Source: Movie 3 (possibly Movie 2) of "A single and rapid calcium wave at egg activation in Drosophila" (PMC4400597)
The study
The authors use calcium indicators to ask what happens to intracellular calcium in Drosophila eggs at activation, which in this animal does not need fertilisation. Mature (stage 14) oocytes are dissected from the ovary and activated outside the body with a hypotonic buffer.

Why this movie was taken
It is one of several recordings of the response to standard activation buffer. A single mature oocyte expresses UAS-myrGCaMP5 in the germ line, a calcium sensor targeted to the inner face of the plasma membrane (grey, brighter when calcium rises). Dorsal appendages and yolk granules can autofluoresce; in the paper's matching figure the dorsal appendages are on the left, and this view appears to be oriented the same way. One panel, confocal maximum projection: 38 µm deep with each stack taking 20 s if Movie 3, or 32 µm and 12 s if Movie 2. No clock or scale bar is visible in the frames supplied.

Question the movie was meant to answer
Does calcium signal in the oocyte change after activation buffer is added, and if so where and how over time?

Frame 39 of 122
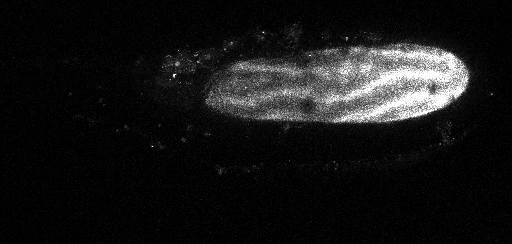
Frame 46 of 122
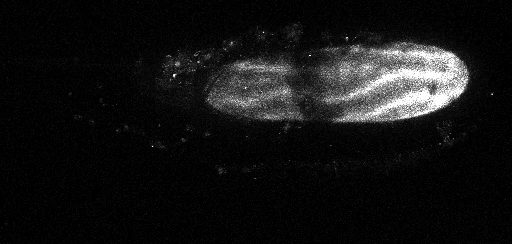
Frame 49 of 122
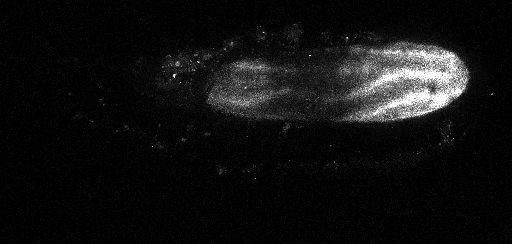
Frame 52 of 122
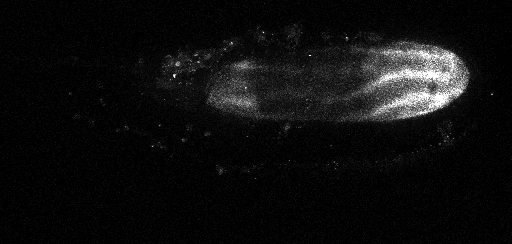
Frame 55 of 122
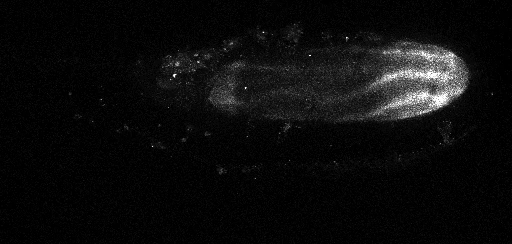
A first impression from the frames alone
Mid-body cortex dims, refills to its earlier level, then collapses: raised cortex is rescued before it fails. Seen: the high-calcium mid-body dims around the small dark spot (frames 40-44, visible at 42), is back near its earlier level at 45, and falls almost to rest across the whole width by 46. A smaller refill follows on the posterior side at 47. Known: each region is usually described as rising once and recovering once. Inference: the cortex there sits near a switching threshold, so high-calcium neighbours can retrigger it without a refractory period. That suggests a bistable or excitable membrane in which recovery is a contest between pumps and lateral support. A brief depth change is less likely, because the folds and outline hold still, but it is not excluded.

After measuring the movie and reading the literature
Middle of activating fly egg re-fires calcium
In one activating fly egg (of three in standard buffer), a narrow belt beside where two calcium waves met flickered while the rest stayed steadily high, dimmed to half, returned to full brightness for one time point, then collapsed as recovery began there.

When a fly egg is activated, calcium sweeps across it, stays high for minutes, then falls. In this egg, matching Movie 2 of the paper (12 s per stack), a posterior wave met one from the anterior, the last cortex filling at frame 33. Recovery then began in mid-body and spread to both poles.

What limits the claim comes first. The full refill happened once, in one egg. Movie 3, where waves also meet, shows no interior flicker, although an injected 20% dip would have been found in 27 of 30 blocks; its 20 s stacks could still blur brief pulses. Movie 1 has no collision and Movie 4 is too dim. There is no reference dye and there are no raw slices, so the mechanism cannot be tested here.

The refill itself is real. A belt just posterior to the meeting line fell to 0.48 of its plateau by frame 44, returned to 1.02 at 45, and dropped to 0.27 at 46 and 0.03 at 48, a jump of 18-26 noise units. Posterior cortex kept falling and the anterior body stayed level, so gain or a misplaced frame does not explain it. Debris, poles, outline and folds held still.

The reader missed that the belt was already unstable. From frames 34 to 44 its variance was 8-14 times shot noise, against about 1 farther back. Its lower part re-rose four times, every second frame and ever less strongly, out of step with the upper part. That rhythm sits at the sampling limit, so a faster oscillation may be aliased.

The interpretation is only partly supported. Re-rises every 24 s argue against a longer complete refractory period there, though the early ones are partial. Support from high neighbours is not what the pattern suggests: the rise was largest where calcium had fallen most, overshot the plateau, and both flanks were dimmer. I favour re-ignition within the belt, but invasion from one side inside a single stack is not excluded. Small rises on each side at 46 and 47 rest on one frame each, and the anterior one barely exceeds isolated rises elsewhere. The belt abuts a persistent dark spot, so local damage or uneven buffer is a live alternative. Bistability is untested.

The paper reports centre-first recovery but says no oscillations were seen; Figs 1 and 2 would not resolve this event. A later study mentions repeated failed initiations, and repeated release is known in other eggs. Two key papers were unavailable. This is a solid observation in one egg and a reason to reopen the raw slices.

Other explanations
1. Lateral support from raised flanks, bistable membrane (first reader): about 25% as the driver. Central maximum, overshoot and falling flanks speak against; invasion within one stack is not excluded.
2. A faster local oscillation aliased by 12 s stacks: about 40%, overlapping with re-ignition. For: lower patch alternates every second frame, upper and lower out of step. It would make f45 an ordinary cycle. Against: f45 is far larger than the shrinking earlier rises.
3. Local damage, stretch or uneven buffer at the persistent dark spot (x about 305, y about 128): about 20-25%. For: the belt abuts the spot, the Methods admit uneven buffer spread, local pressure raises calcium (Fig. 4), and Movie 3 lacks the effect. Not testable with one such egg.
4. Local depth or surface movement: about 7%. Against: still outline, folds, poles and debris in a 32 um projection. For: belt rests slightly lower after than before (27 versus 33 counts), and its fold pattern at f45 matches plateau only at r = 0.86. No reference marker.
5. Misplaced frame, gain, codec, bleaching: under 2%; posterior and anterior body run smoothly through f45.
Rivals 1-3 concern cause and can overlap.

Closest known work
Nearest opened: PMC4400597 (source). Same movie; centre-first recovery stated. Left as new: belt flicker, and the full refill just before collapse.
PMC8331238 (opened at passages): some eggs attempt waves several times without propagation, and calcium can rise at many cortical places. Same: fly cortex can fire more than once. Differs: failed initiations, not re-rises on a completed plateau.
PMC7044060 and PMC7252351 (opened at passages): actin and Plc21C in the fly wave; no re-rise in the passages read.
PMC7574550 (review, opened at passages): single wave in fly, repeated oscillations in other eggs, so repeated release is a known kind; those are not a belt.
PMC11184134 (abstract only): excitable media, fertilisation waves included, defined by a refractory state.
Kaneuchi et al. 2015 and the Trpm study did not come up in searches and were not read, so absence from print is not established.

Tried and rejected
Misplaced or repeated frame, global gain. Sideways movement: whole-frame registration gave up to 1.4 px, attributed to the changing bright pattern because debris and poles did not move. Shot noise. Same detector in other movies with injected dips. Profile test for filling from the edges. Movie 3 outline detections as flicker. An outward pulse at the primary wave's speed: dropped, as each side rise has one frame. Main-movie detections before f34 not counted, since the primary waves were still filling.

